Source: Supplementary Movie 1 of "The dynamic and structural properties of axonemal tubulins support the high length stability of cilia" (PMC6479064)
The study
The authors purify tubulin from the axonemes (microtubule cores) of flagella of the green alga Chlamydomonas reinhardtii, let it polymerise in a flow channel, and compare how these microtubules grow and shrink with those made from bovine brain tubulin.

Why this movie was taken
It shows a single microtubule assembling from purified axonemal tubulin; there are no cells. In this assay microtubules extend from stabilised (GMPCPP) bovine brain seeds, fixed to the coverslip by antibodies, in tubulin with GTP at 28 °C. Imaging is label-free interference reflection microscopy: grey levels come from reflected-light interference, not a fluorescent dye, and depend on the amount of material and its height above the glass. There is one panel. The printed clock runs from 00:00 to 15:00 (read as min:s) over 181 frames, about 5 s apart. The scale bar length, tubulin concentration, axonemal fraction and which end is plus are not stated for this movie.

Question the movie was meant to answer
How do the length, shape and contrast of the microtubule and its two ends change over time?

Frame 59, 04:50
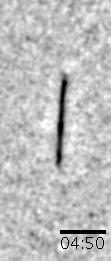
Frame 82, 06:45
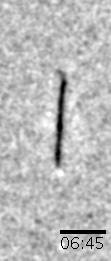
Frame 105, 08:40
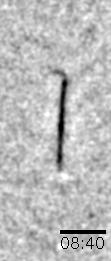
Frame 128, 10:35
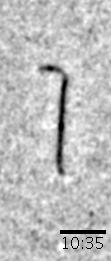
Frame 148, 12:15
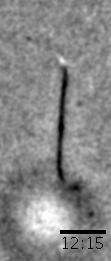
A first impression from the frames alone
Axonemal tubulin polymerises as a persistent sharp hook at an ordinary growth rate. Seen: a faint extension bends to one side from about 05:30. It lengthens along that curve, is nearly perpendicular to the shaft by 08:40, stays on the same side and does not shrink back. Its rate over 06:45-08:40 is about 0.2 µm per minute if the bar is 3 µm, like the bovine control. Known: a closed microtubule has a persistence length of order a millimetre, so thermal motion cannot bend a sub-micrometre piece this sharply, while free single protofilaments curl far more tightly. Inference: several protofilaments still bonded side to side may keep adding subunits for minutes without closing. That would uncouple elongation from tube closure and imply strong longitudinal bonds in axonemal tubulin.

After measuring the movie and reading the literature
Curved growing microtubule tip, already the paper's finding
A microtubule made from algal flagellar tubulin grows a faint, sideways-curving tip for about five minutes, then straightens; this is real, but it is exactly what the paper says the movie shows.

A microtubule normally grows as a stiff, nearly straight tube. Here the upper end of one microtubule of Chlamydomonas axonemal tubulin puts out a faint extension that leans left and lengthens along a curve. The hook is real. On five-frame means it goes from 14 to 24 pixels between frames 66 and 121, reaches about 90 degrees or more, and has a radius of several tenths of a micrometre; the same tracing finds nothing in random background. With a 3 µm bar assumed, it grows at about 0.19 µm/min over the first reader's interval.

What the movies cannot test comes first: protofilament number, tube closure and bond strength. Grey level depends on height, and both tips turn bright at other times. In Movie 9 the curved tip is brighter than its stem, which does not support a plain thin-tip reading, though height or label could explain it.

Several results narrow the claim. Growth along the hook has pauses, at frames 71-86 and 118-124. Rough bovine growth phases in Movie 2 were 0.18-0.28 µm/min, so the hook is at the low end. It does not last: near frame 126 a diffuse cloud appears at its tip, the contour jumps within 10-15 s, the far part turns as dark as the shaft, and it straightens by about frame 146. The lower end later curves too.

A curved tip appears in 2 of 3 other axonemal movies opened, Movies 11 and 9, both chosen by the authors to show it, and not in Movie 3. Steady elongation was measured in one hook only; Movie 11 gave no trend above noise. None of four bovine microtubules hooks by eye, but my automated bovine control failed and four is too few for a 5-10% event.

The best explanation remains an unclosed sheet of several protofilaments, about 70% likely. Curvature is too strong for a closed tube bent by heat (established knowledge), and the authors' micrographs show open sheets. A tilted tube or a held tip is not excluded.

None of this is new. The movie is described as 'Curved tip structure of a growing axonemal microtubule'. The paper reports such tips in 5-10% of microtubules above 9 µM and none for brain, plots lengths and curvatures, draws the model, and proposes cryo-EM. Reviewers raised rivals. Kinesin-5 induces similar ends. All that is left is one growth rate along one hook.

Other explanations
1) Closed microtubule tilted or bent out of plane. About 12%. For: contrast inversions at both ends; Movie 9's bright curved tip; raised by Reviewer 2. Against: the in-plane contour itself turns about 90 deg within about a micrometre and holds for minutes; curved tips also appear in TIRF.
2) Tip held by glass or debris. About 10%. For: length stalls at 71-86 and 118-124, then a sudden jump and swing after a diffuse object appears at the tip. Against: no visible object at the bend earlier; the authors report 5-10% of axonemal microtubules and none for brain, which my 0 of 4 cannot check.
3) Contaminating binding protein or non-polymerising tubulin. About 5%. For: Reviewer 1 raised the latter; a motor can make the same shape. Against: authors' mass spectrometry and gel and hooks after cycling.
4) Imaging or tracking artefact. Under 3%: background control traced nothing.

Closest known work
Nearest: PMC6479064 (source paper, opened): same movie, observation and explanation. Left over: one contour growth rate along one hook, implied by its model.
PMC4600729 (passages read): with dimeric kinesin-5, 72% (34/47) of microtubules have tips curved at least 90 deg, some of which straighten into the lattice; stabilised longitudinal contacts proposed. Same shape and reading; differs because a motor is needed.
PMC7387542 (passages read): cryo-tomography of bent protofilaments on growing ends; long, gently curved clusters in about 5% of microtubules at 1 uM paclitaxel. Static, and a drug.
PMC9064298 (passages read): IRM and modelling; strong longitudinal interactions and tapered ends; the passages show no hooks.
PMC12146719 (not opened; abstract opening): clustered protofilaments at ends.

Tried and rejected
First tracer doubled back along the shaft; replaced by one with limited turning. Single-frame lengths after frame 141 are unreliable because contrast inverts.
Automated bovine negative control failed: the end tracer returned turns over 40 deg in 3 to 22 of 45-47 samples per end, and an earlier bend fit reached 34 deg, although the enhanced frames show straight filaments. It does not discriminate, so I claim bovine straightness by eye only.
Movie 11 tracing was noise-limited and showed no elongation trend before frame 195.
A second bovine fit, microtubule A at frames 108-165, gave -0.08 um/min, against visible regrowth, and was not used as a growth rate; the other bovine rates use the same segmentation and are rough.
Dimness as a protofilament count, and the saturated Movie 9 intensities as a test of it, were rejected.

